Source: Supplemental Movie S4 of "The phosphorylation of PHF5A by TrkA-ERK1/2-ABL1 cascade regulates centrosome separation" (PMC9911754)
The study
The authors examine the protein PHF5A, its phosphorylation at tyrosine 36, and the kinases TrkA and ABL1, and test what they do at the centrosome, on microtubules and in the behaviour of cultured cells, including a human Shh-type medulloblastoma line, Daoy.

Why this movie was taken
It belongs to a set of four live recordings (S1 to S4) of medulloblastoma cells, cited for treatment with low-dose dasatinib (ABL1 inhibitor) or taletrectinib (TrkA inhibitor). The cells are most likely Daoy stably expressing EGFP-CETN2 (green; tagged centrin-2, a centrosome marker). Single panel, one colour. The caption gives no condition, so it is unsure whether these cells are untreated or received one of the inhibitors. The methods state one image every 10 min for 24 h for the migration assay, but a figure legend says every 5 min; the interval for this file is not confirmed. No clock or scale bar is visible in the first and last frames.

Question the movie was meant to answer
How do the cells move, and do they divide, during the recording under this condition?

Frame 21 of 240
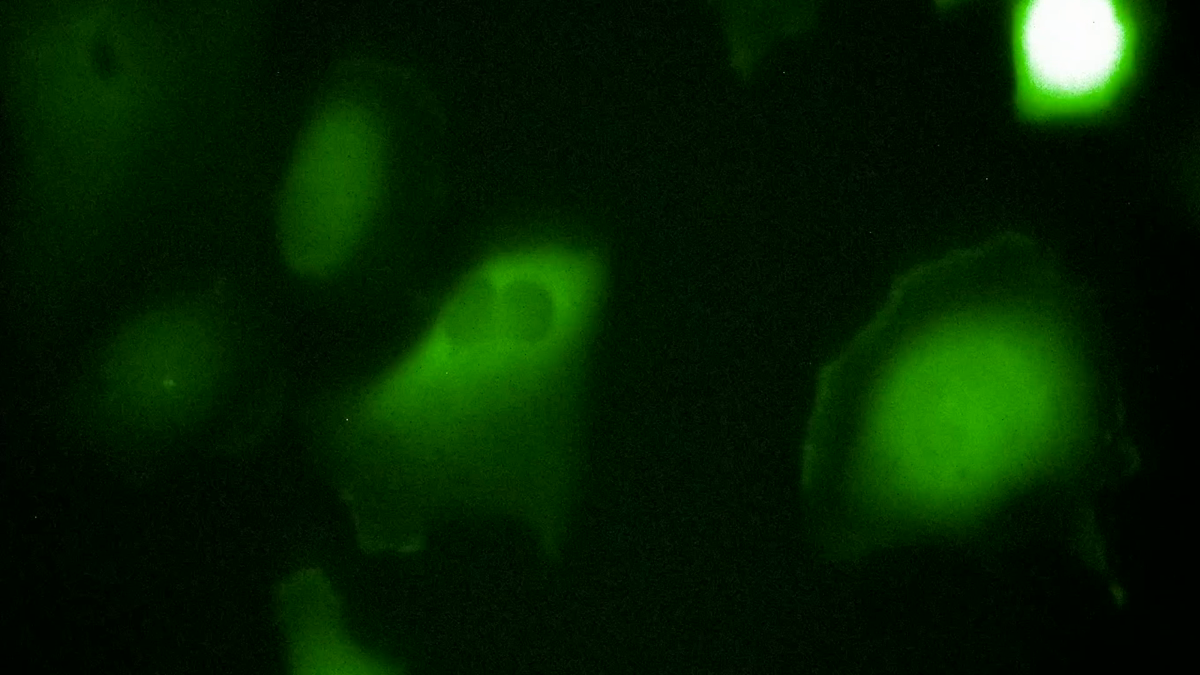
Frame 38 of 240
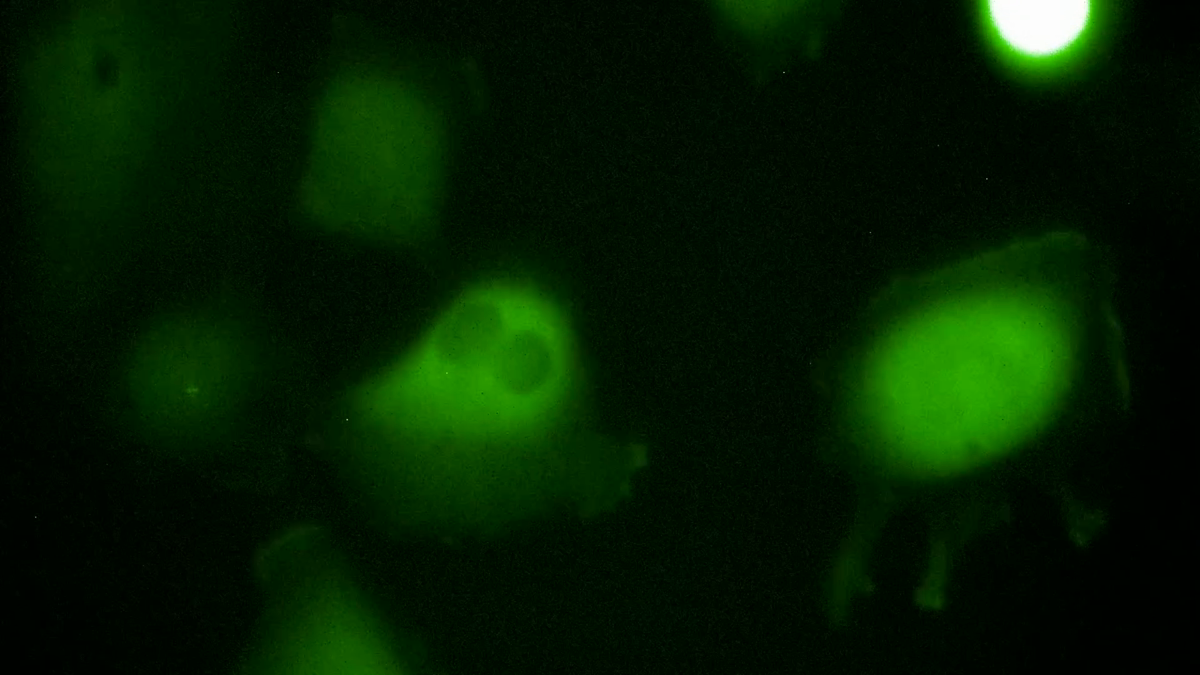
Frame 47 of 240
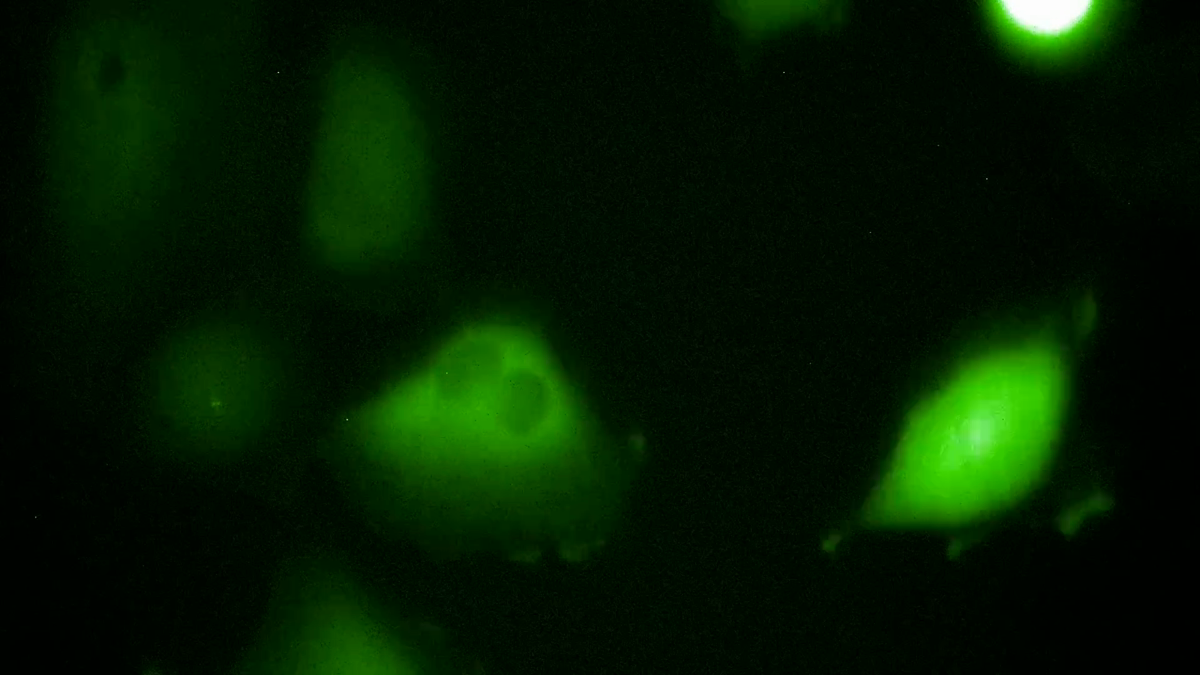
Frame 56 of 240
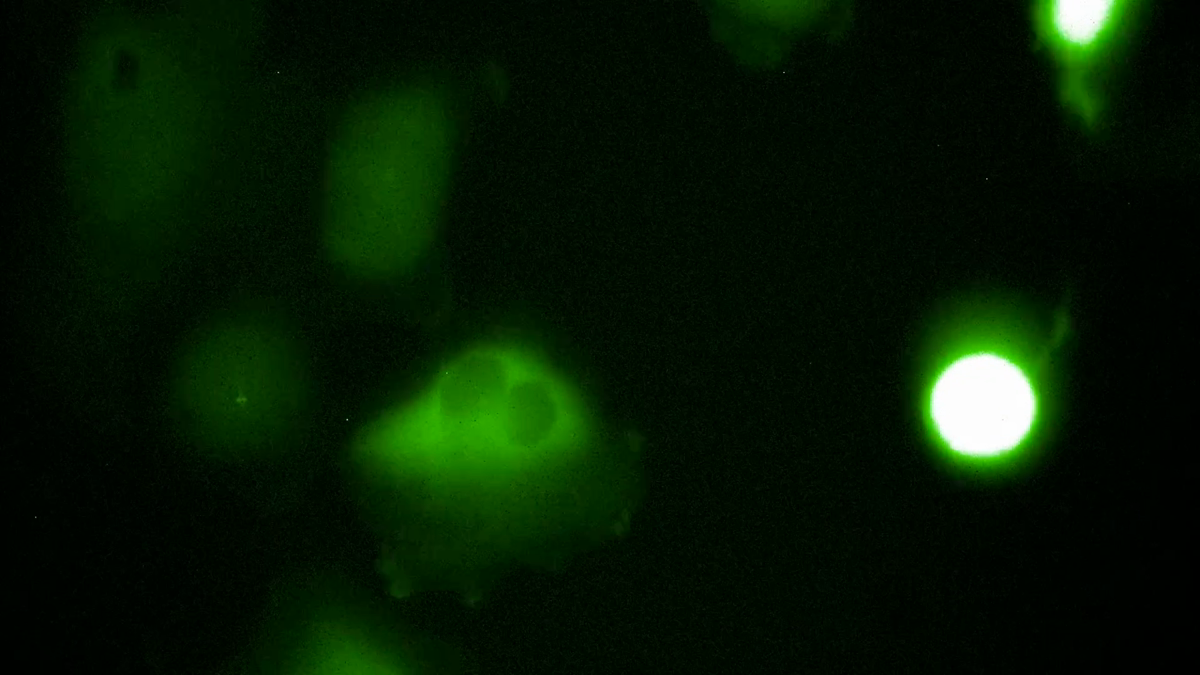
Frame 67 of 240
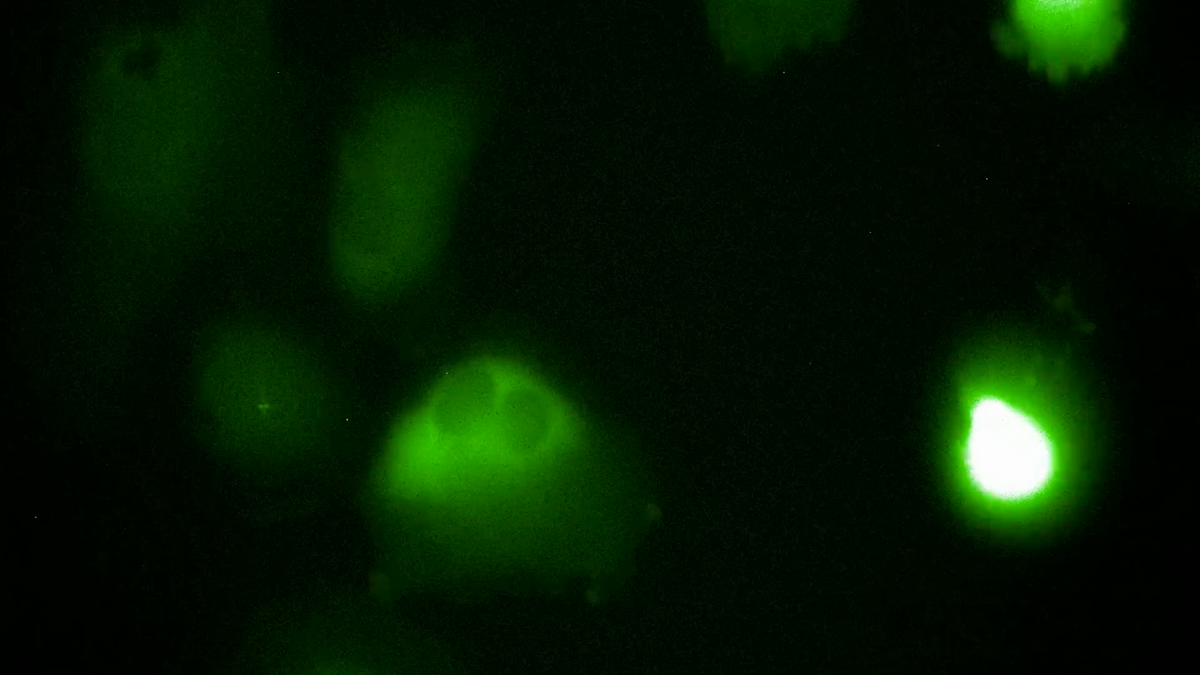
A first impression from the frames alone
Three cells repeat one sequence: long rounding, abrupt lobed break-up, then re-spreading without clearly separated daughters. The frames show each cell lose its spread form, stay thick for a long time, break abruptly into lobes (52, 94 and 197-210) and flatten again. The second and third end as one apparent body; the border hides the outcome of the first. The notes count 28, 38 and 46-53 images from rounding to lobes, against 11-14 images for clearly dividing cells in two companion recordings. A failed division is expected to give binucleate or tetraploid cells with extra centrosomes. The inference is delayed mitosis followed by failed cytokinesis or slippage. Prolonged non-mitotic contraction and overlapping daughters remain open. The treatment is unknown, so no kinase can be blamed.

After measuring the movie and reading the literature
Drug-treated tumour cells round up unusually long
In one movie of tumour cells given a TrkA inhibitor, all three cells that rounded up stayed round longer than five of the seven scored vehicle-treated cells, and one of the three seemed to split and rejoin; why they did so was not tested.

A dividing animal cell rounds up, furrows and flattens as two daughters. The first reader saw three cells round for long, break into lobes and flatten as apparently one. No DNA marker, z-stack, stated interval or replicate field exists here, so mitosis, nuclear number and cause are untested.

Seen: long rounding in 3 of 3 S4 cells, about 28, 39 and 47-54 unique images once repeated frames are removed. The condition, unknown to the first reader, is in the supplementary legend: S4 is 40 nM taletrectinib, a TrkA inhibitor, and S1 is DMSO. All 5 fully visible DMSO cells take 11-18, and 2 of 2 scored in 5 nM dasatinib take 12 and 14. Against this, 1 border-cut DMSO cell stays bright for about 51, another has an undetermined but not evidently short bright phase, and in 25 nM dasatinib one cell takes 24 and one 7, with an uncertain interval.

The shared ending is not established. Rejoining is seen in 1 of 3, cell 2: two equal lobes at 94, one mass by 104-108, and one outline to the end. Two nuclei are not resolved. Its box signal falls 17% from frame 44 to 155 and partly recovers, but relative to a neighbour it falls 37% before recovering, so loss of material is not ruled out by intensity. Cell 3 shows two bodies at 205-208 and ends as a flat part with a bright ball. A DMSO cell kept that look for over 100 frames and then resolved into two cells, so cell 3 may have divided. Cell 1 is cut by the border.

The cause is open. TrkA inhibition is plausible: the paper reports cytokinesis failure after PHF5A knockdown and arrest with Y36F in HeLa. Light damage is a serious rival, since strong blue light prolongs mitosis and later entry goes with longer rounding in S4. A different interval and chance are also possible.

The paper uses the movies for migration and says proliferation is little affected, with counts at 10 nM, not 40 nM. In the parts I opened, mitotic length under taletrectinib is not reported; five searches found nothing closer. What remains new is a small lead: three cells, one field. The decisive test is H2B-tagged cells in DMSO and 40 nM taletrectinib at low light, scoring mitotic length and nuclei per cell.

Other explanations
1. Light damage. For: PMC10620154 reports that strong blue light prolongs mitosis and delays centrosome separation; in S4 duration rises with entry time (unique image 15, 39, 116 gives 28, 39, 47-54), and the two latest scored DMSO cells are the two longest. Against: S4 cell 1 entered very early and was already long. About 35%, may combine with the drug.
2. Different interval or exposure in S4. For: interval unstated per file, different repeat pattern. Weakly against: nearly equal unique totals in S1, S2 and S4. About 20%.
3. Overlapping daughters. For: a DMSO cell rounded at 55, lobed at about 70, looked like a flat body with a bright ball for over 100 frames, then resolved into two cells at 213-217; S4 cell 3 looks alike when its record ends. About 55% for cell 3, 25% for cell 2.
4. Non-mitotic contraction or blebbing. For: cell 2 blebs and rocks at 66-93; cell 3 leaves fragments and is out of focus. Against: equal split and recovery in cell 2. About 20% for cell 3, 15% for cell 2.
5. Slippage without furrow: cell 2 shows a furrow-like split, about 10%.
6. Cell-to-cell variation or sampling: three cells in one field, and border-cut long DMSO cells. Cannot be excluded; about 25%.
These overlap and do not sum to 100%.

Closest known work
Nearest opened: PMC9911754 (source; passages and figures opened): delayed or failed division after PHF5A loss or Y36F rescue in HeLa. Left as new: a possible similar event in 1 of 3 rounded Daoy cells, and long rounding in 3 of 3, in a 40 nM taletrectinib movie, cause untested. PMC10620154 (passages opened): blue light prolongs mitosis and delays centrosome separation in RPE1; same prolongation, no failed cytokinesis seen in the passages read. Search abstracts only, not opened: PMC5412395 (v-Src causes cytokinesis failure and binucleate cells; activation of another kinase), PMC8657035 (TrkA overrides the G2/M checkpoint after irradiation), PMC4891019 (cytokinesis regression after chrysotile). Five searches showed no paper on taletrectinib and cytokinesis; that is limited to openly licensed titles and abstracts.

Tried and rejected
Raw frame counts: rejected, since every fifth or sixth frame is a repeat. Spliced record: no whole-field jump noted; large shifts fall in frames when bright cells move (inference). Two nuclei in cell 2: not resolved by contrast or high-pass views, a negative result without a positive control in the same code. Signal ratio to the neighbour with two dark discs: went against my reading (1.17 at 44, 0.74 at 155, 1.00 at 240); the neighbour's own box total rises from 4.87M to 6.41M and later 5.14M, so neither ratio nor absolute sum proves that nothing was lost. Centrin counting in the three S4 cells: not measured; diffuse label and saturation hide the spots by eye. Statistics for a treatment effect: not used, one field per condition.

